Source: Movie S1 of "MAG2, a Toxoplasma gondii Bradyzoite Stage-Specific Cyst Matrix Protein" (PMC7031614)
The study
The authors identify the antigen of a monoclonal antibody raised against T. gondii cysts, name it MAG2, and examine its location, its mobility and the effect of deleting it. Bradyzoites are the slow-growing parasite stage that lives inside cysts in host cells.

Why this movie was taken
It is a representative fluorescence recovery after photobleaching (FRAP) experiment. Parasites of the Pru strain, grown in human foreskin fibroblasts, were induced to bradyzoites for 4 days and imaged live at 37°C. Left panel, red: endogenous MAG2 tagged C-terminally with mScarlet. Middle, green: cytosolic GFP driven by LDH2, the soluble protein control. Right: merge. The purple circle marks the bleached area. The protocol was three images before bleaching, 10 bleaching steps at full laser power (488 and 561 nm), then an image every 2 s for about 1 min. Printed clock in seconds, 0.00 to 56.00 s in the frames seen; playback 1 frame per second. No scale bar given.

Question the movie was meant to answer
After one area of the cyst is bleached, does the MAG2-mScarlet signal return there, how much and how fast, and how does it compare with GFP?

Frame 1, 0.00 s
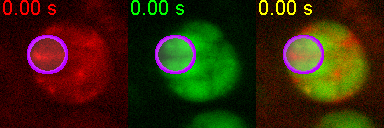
This is a young tissue cyst: a cluster of *Toxoplasma* bradyzoites inside a membrane-bound vacuole in a living fibroblast. Bradyzoites normally secrete proteins that build a glycan-rich wall under the vacuole membrane and fill the space between parasites with matrix. LDH2-driven GFP marks the parasites' cytosol, where a small soluble protein should diffuse freely but stay within each plasma membrane, unless parasites share cytoplasm.

MAG2-mScarlet appears complementary to GFP. It forms patches at the cyst edge and streaks in the interior, including one inside the bleach circle where GFP dims into a dark band. That fits MAG2 outside the parasites, in matrix or near the wall, though blur through the packed cyst prevents certainty. A second GFP-positive vacuole lies alongside with little MAG2 signal, perhaps because it is less differentiated or mostly out of focus.

The cyst is still unbleached: both proteins fluoresce inside the circle, which spans part of its margin (the pale overlay alters apparent brightness there). Bleaching will destroy fluorophores, not proteins, so rapid return would require unbleached molecules to move in. MAG2 could arrive through matrix continuous with the rest of the cyst; GFP only from unbleached cytosol connected to the bleached part. Lasting darkness could mean MAG2 is bound in a network or confined without an unbleached supply.

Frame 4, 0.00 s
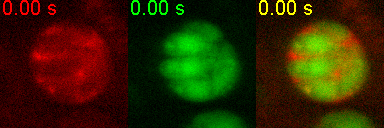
The cyst is still in its pre-bleach state. This is the same first exposure with the overlay removed, so it reveals the anatomy of the target rather than any change. Two GFP-filled lobes lie side by side there, probably individual bradyzoites or tightly packed groups, with their outer ends at the cyst margin. MAG2-mScarlet is strongest in the cleft between them, brightest at the margin and tapering inward, and weaker over the lobes themselves. This strengthens the case that much of MAG2 is outside the parasites, in matrix that reaches the periphery, although resolution cannot separate matrix from wall or parasite surface.

The layout also matters for recovery. Both lobes have their brightest cytosol near the inner edge of the target and extend inward beyond it, so unbleached cytosol could resupply GFP without any exchange between parasites. MAG2 would have to come along the cleft or around the margin, if those spaces connect and the protein is free to move.

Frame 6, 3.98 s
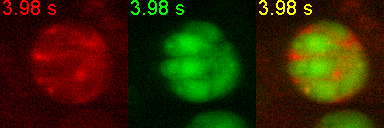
The cyst held steady through the pre-bleach interval: the bradyzoites kept their positions and shapes, and MAG2 stayed concentrated in the same places, including the cleft between the two target lobes, the peripheral patches and the interior spot. Small differences in MAG2 brightness are no larger than the noise between images, and neither protein faded clearly. A large loss inside the target after the laser steps can therefore be attributed to bleaching rather than to parasites moving or ordinary imaging.

Stable patches do not show that MAG2 is immobile. Individual molecules could be bound in a matrix network, or could exchange continuously while the accessible space between parasites keeps the overall pattern constant. GFP illustrates the point: cytosolic molecules are expected to diffuse quickly, yet their distribution looks just as fixed because the parasite boundaries contain them. Only bleaching can separate a static pattern from static molecules.

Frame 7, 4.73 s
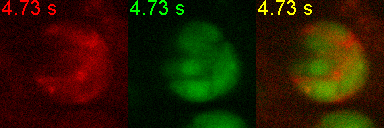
The bleach steps have destroyed nearly nine-tenths of MAG2-mScarlet fluorescence in the target, including the bright marginal patch and the outer cleft, while leaving the cyst's architecture in place. MAG2 loss fades with distance instead of stopping at the target's edge: it is still marked in the nearest marginal patches and falls to about a tenth in the far part of the cyst. Stray laser light could produce that gradient as well as some movement during bleaching, but most MAG2 elsewhere, including the interior spot, was not drawn through the beam.

GFP falls in both target bradyzoite lobes, to about a third of its level in the target. Their outer ends are almost dark; the upper lobe also dims well inward, while the other keeps a distinct core, which lay just outside the bleached area. Neighbouring lobes dim by a fifth to a third, whereas the separate second vacuole hardly changes. Probably GFP flowed into the laser area within each target parasite, with stray light adding to the loss around it. The surviving core could now supply one dark end; the upper lobe has a smaller visible reserve.

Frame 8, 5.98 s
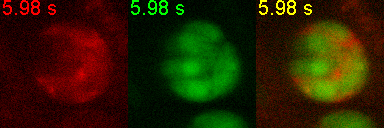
The two target bradyzoites regain GFP fluorescence within 1.25 s, while the MAG2-mScarlet gap at the cyst edge stays dark. GFP returns toward the outer end of the lobe that kept a bright core and through much of the upper lobe, bringing the target from about a third to half of its pre-bleach level. That speed fits a soluble protein diffusing a few micrometres through cytosol enclosed by one plasma membrane. Not all of the rise is refilling, however: the core and neighbouring, unbleached lobes also brighten, whereas the separate second vacuole does not. The first image was therefore not simply recorded dimmer overall. Probably stray 488 nm light had driven some GFP near the target into a reversible dark state, a known complication of FRAP (PMC4169462).

MAG2 remains missing from the marginal patch and cleft, although bright MAG2 persists close by along the margin and inside the cyst. The very slight rise in the target is about what the returning GFP could add by leaking into the MAG2 channel. An early lack of exchange suggests MAG2 is bound or trapped in matrix or wall, but slow movement over the next minute is still possible.

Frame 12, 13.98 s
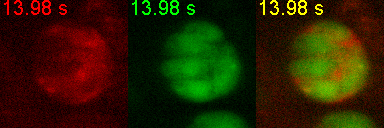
GFP is still redistributing inside the target bradyzoites, and a little MAG2 signal is now returning to its gap. In the lobe with the bright core, the core has dimmed by roughly a tenth since 5.98 s while the cytosol around it has changed little. The upper lobe's outer part has brightened by about a fifth. The core therefore loses GFP that nearby unbleached lobes do not lose, which points to real movement as well as recovery from a dark state, but little of that loss reappears at the lobe's outer end; some may spread out of the focal plane. The core could be a nucleus releasing GFP through its pores, or cytosol hemmed in by organelles.

MAG2 shows a small but consistent rise, strongest where the marginal patch used to be: nearly a tenth of its lost signal in 8 s. GFP there is flat over the same time, so leakage between channels does not explain it. Most MAG2 remains missing next to bright MAG2, which favours binding or trapping, with a slowly mobile minority.

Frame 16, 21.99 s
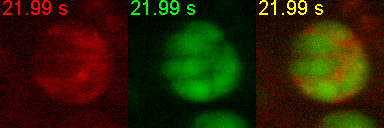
GFP has nearly levelled off in the lobe that kept its core, while the upper target lobe is still gaining slowly and most of the MAG2-mScarlet gap persists about 17 s after bleaching. The core remains brighter than its outer end, as it was before bleaching, so that difference mainly reflects the parasite's shape or internal organelles. Both target lobes were brighter than the lobe next to them before the bleach and are now dimmer, and that neighbour loses no more than ordinary imaging fade, which argues against rapid sharing of cytosol with it. The two target lobes, equally bright at first and then unequal, are drawing closer together. They could be exchanging GFP, or the upper one could be refilling from cytosol outside the focal plane.

MAG2 continues its faint return, now roughly an eighth of the signal lost at the marginal patch and less over the parasites. It reappears where MAG2 was concentrated before, as expected if a small mobile fraction reaches the same matrix or wall sites. The bulk has not been replaced, so binding remains the likeliest explanation, although a barrier could look the same.

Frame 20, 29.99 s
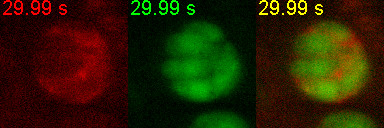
The cyst changes only slowly now, with MAG2-mScarlet still largely missing from the marginal gap and cleft about 25 s after bleaching. The faint signal that returned at the margin and along the cleft persists with little further gain. The marginal patch flanking the gap weakens steadily, but so do the interior spot and MAG2 far from the target, so most of this is fading from repeated imaging. A little MAG2 leaving the flank for the gap could be hidden within it.

GFP in the lobe that kept its core is level apart from that kind of fading, which suggests it has finished mixing its surviving pool. The upper lobe's middle still brightens slightly although GFP elsewhere fades, so some slower supply reaches it. MAG2 has now had several times longer than most of GFP's redistribution took. Exchange on this timescale is therefore a minority of the protein, strengthening the case for binding in matrix or wall. A barrier around the gap remains possible, and slower turnover over minutes or hours is untested here.

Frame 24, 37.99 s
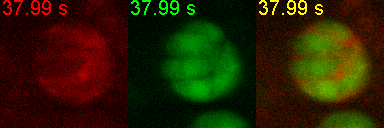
The cyst changed little over these 8 s: about 33 s after bleaching, most MAG2-mScarlet is still missing from the marginal gap and cleft. GFP stays level in the target lobe that kept its core, and the upper lobe edges closer to it. The marginal MAG2 patch beside the gap is still distinct, but both it and the interior spot have lost about a fifth of their signal since 5.98 s, which fits fading from imaging.

The inner edge of the gap is the telling feature. Unlike the natural MAG2 patches, whose shape could persist while molecules exchange, this boundary was at least partly made by the laser, and freely moving MAG2 should blur it within seconds. It remains recognisable, with only a faint regained signal at the margin and along the outer cleft, about a sixth of what was lost at the brightest site. Most MAG2 here is therefore probably held in matrix or wall, with a small mobile fraction. The steady GFP pattern also shows that the parasites have barely shifted, so movement is not masking MAG2 recovery.

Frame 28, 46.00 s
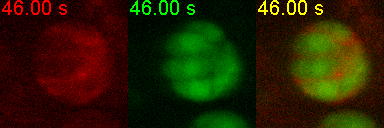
The cyst again shows little net change: about 41 s after bleaching, MAG2-mScarlet has returned only faintly to the marginal gap and outer cleft, and the two target bradyzoites now have nearly equal GFP. Unbleached MAG2 in the matrix or wall has faded by roughly a fifth since the bleach, so even a constant signal in the gap represents a slightly growing share of what remains. The interior spot and the marginal patch beside the gap stay in place.

The GFP control has a limit worth stating. Its redistribution shows that soluble protein still moves inside these parasites after the laser steps, but it samples cytosol, whereas MAG2 probably lies outside the parasites. A secreted soluble protein is the better comparison. In another movie of this study, mScarlet given only a signal peptide dims throughout its cyst after a local bleach and leaves little gap by the second image. Space in that cyst is therefore open to diffusion, which makes binding of MAG2 to the matrix or wall more likely than simple confinement, though this particular cyst could differ.

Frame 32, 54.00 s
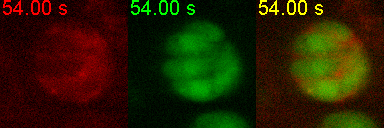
The cyst still shows little net change: about 49 s after bleaching, MAG2-mScarlet at the former marginal patch has regained just under a fifth of what it lost, the cleft shows a weaker streak, and GFP is nearly equal in the two target bradyzoites. The interior MAG2 spot and the patch beside the gap continue their gradual fading, along with MAG2 far from the target, so this is not evidence of dispersal.

The weak return concerns exchange of existing MAG2, not the parasites' ability to make more. In other work, mScarlet takes far longer than a minute, up to hours, to become fluorescent after synthesis (PMC11457934), so newly made MAG2 could not fill the gap here. Mature, unbleached protein, already in the matrix or freshly released from parasite stores, could account for the small gain. If most MAG2 is held in the matrix or wall, it could help form a lasting scaffold around the parasites, but FRAP shows retention, not function.

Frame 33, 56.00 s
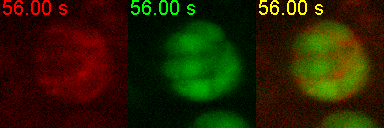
The cyst ends the recording with most MAG2-mScarlet still depleted at the margin and cleft about 51 s after bleaching, and the unbleached MAG2 forms a crescent around the gap. The interior spot and the patch beside the gap remain in place, dimmer than just after the bleach.

For this cyst, MAG2 recovers slowly and slightly: the marginal patch has regained roughly a fifth of its lost signal in nearly a minute, or somewhat more once fading is allowed for, whereas most of GFP's return came within seconds. GFP's recovery is only partial. The two target bradyzoites were the brightest before bleaching and now match each other but remain dimmer than the lobe beside them, probably because they refilled from a reduced cytosolic pool. Incomplete GFP recovery thus reflects a limited supply, while MAG2 stays low despite bright MAG2 close by. Most MAG2 is therefore probably held in matrix or wall, with a small, slowly exchanging fraction, although barriers between compartments and turnover slower than a minute cannot be excluded.

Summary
This young tissue cyst encloses *Toxoplasma* bradyzoites within one vacuole. LDH2-driven GFP fills their cytosol. MAG2-mScarlet is concentrated at the cyst margin, in clefts between parasites and in an interior spot, so much of it probably lies in matrix or wall.

Both patterns were stable before bleaching (0.00–3.98 s). At 4.73 s MAG2 in the target had fallen to about 13% of its starting level and GFP to about 29%, with losses grading outward. GFP reached about 51% by 5.98 s, partly through brightening that also affected unbleached lobes but not the separate second vacuole, and about 55% by 13.98 s. The spared core of one target lobe dimmed meanwhile. That lobe levelled off by about 22 s, but the upper lobe kept gaining slowly until the two were nearly equal, both still dimmer than the adjacent lobe.

Most of the MAG2 gap remained to 56.00 s. A faint signal nevertheless built up over tens of seconds, strongest at the former marginal patch and outer cleft. Unbleached MAG2 faded by roughly a quarter over the recording.

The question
MAG2 returned only weakly and slowly, whereas most GFP recovery occurred within seconds. In the target, MAG2 rose from about 21% of its starting level at 5.98 s to 29% at the end while GFP stayed flat; the marginal patch regained just under a fifth of its lost signal, without correction for fading. The earlier MAG2 rise, from 13 to 21%, could largely be GFP leaking into that channel. The movie clearly answers the comparison for this one cyst, but gives only an approximate mobile fraction. Cytosolic GFP does not test diffusion through the matrix. In another movie of the study, signal-peptide mScarlet nearly evens out across its cyst by 1.1 s after the first post-bleach image, which favours binding of most MAG2 over simple confinement.

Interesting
1. MAG2 signal returns at the sites it occupied before, while GFP there is flat, so bleed-through is not the cause. A small mobile pool rebinding there is likeliest. Recovery of mScarlet from a dark state would also copy the old pattern, but in the study's MAG1-mScarlet movie the same tag regained only about a third as much. Moderate confidence. Bleaching a whole cyst would test this.

2. The two target lobes begin equally bright, become unequal after bleaching (ratio 0.63 at 4.73 s) and approach equality again (about 0.91 by 56.00 s), while the adjacent lobe shows only fading. In other work, bradyzoites in cysts up to day 6 of differentiation are connected two by two and later separate (PMC5477499), so these could be a connected pair. However, the upper lobe keeps gaining after the other has stopped losing, so supply from outside the focal plane is also possible. Low to moderate confidence. Bleaching one lobe alone while measuring both would test this.

3. One bleached lobe kept a bright GFP core that dimmed over several seconds (5.98–21.99 s). The core could be a nucleus exporting GFP slowly, or cytosol partitioned by organelles. Low to moderate confidence. A nuclear marker with faster imaging would distinguish them.

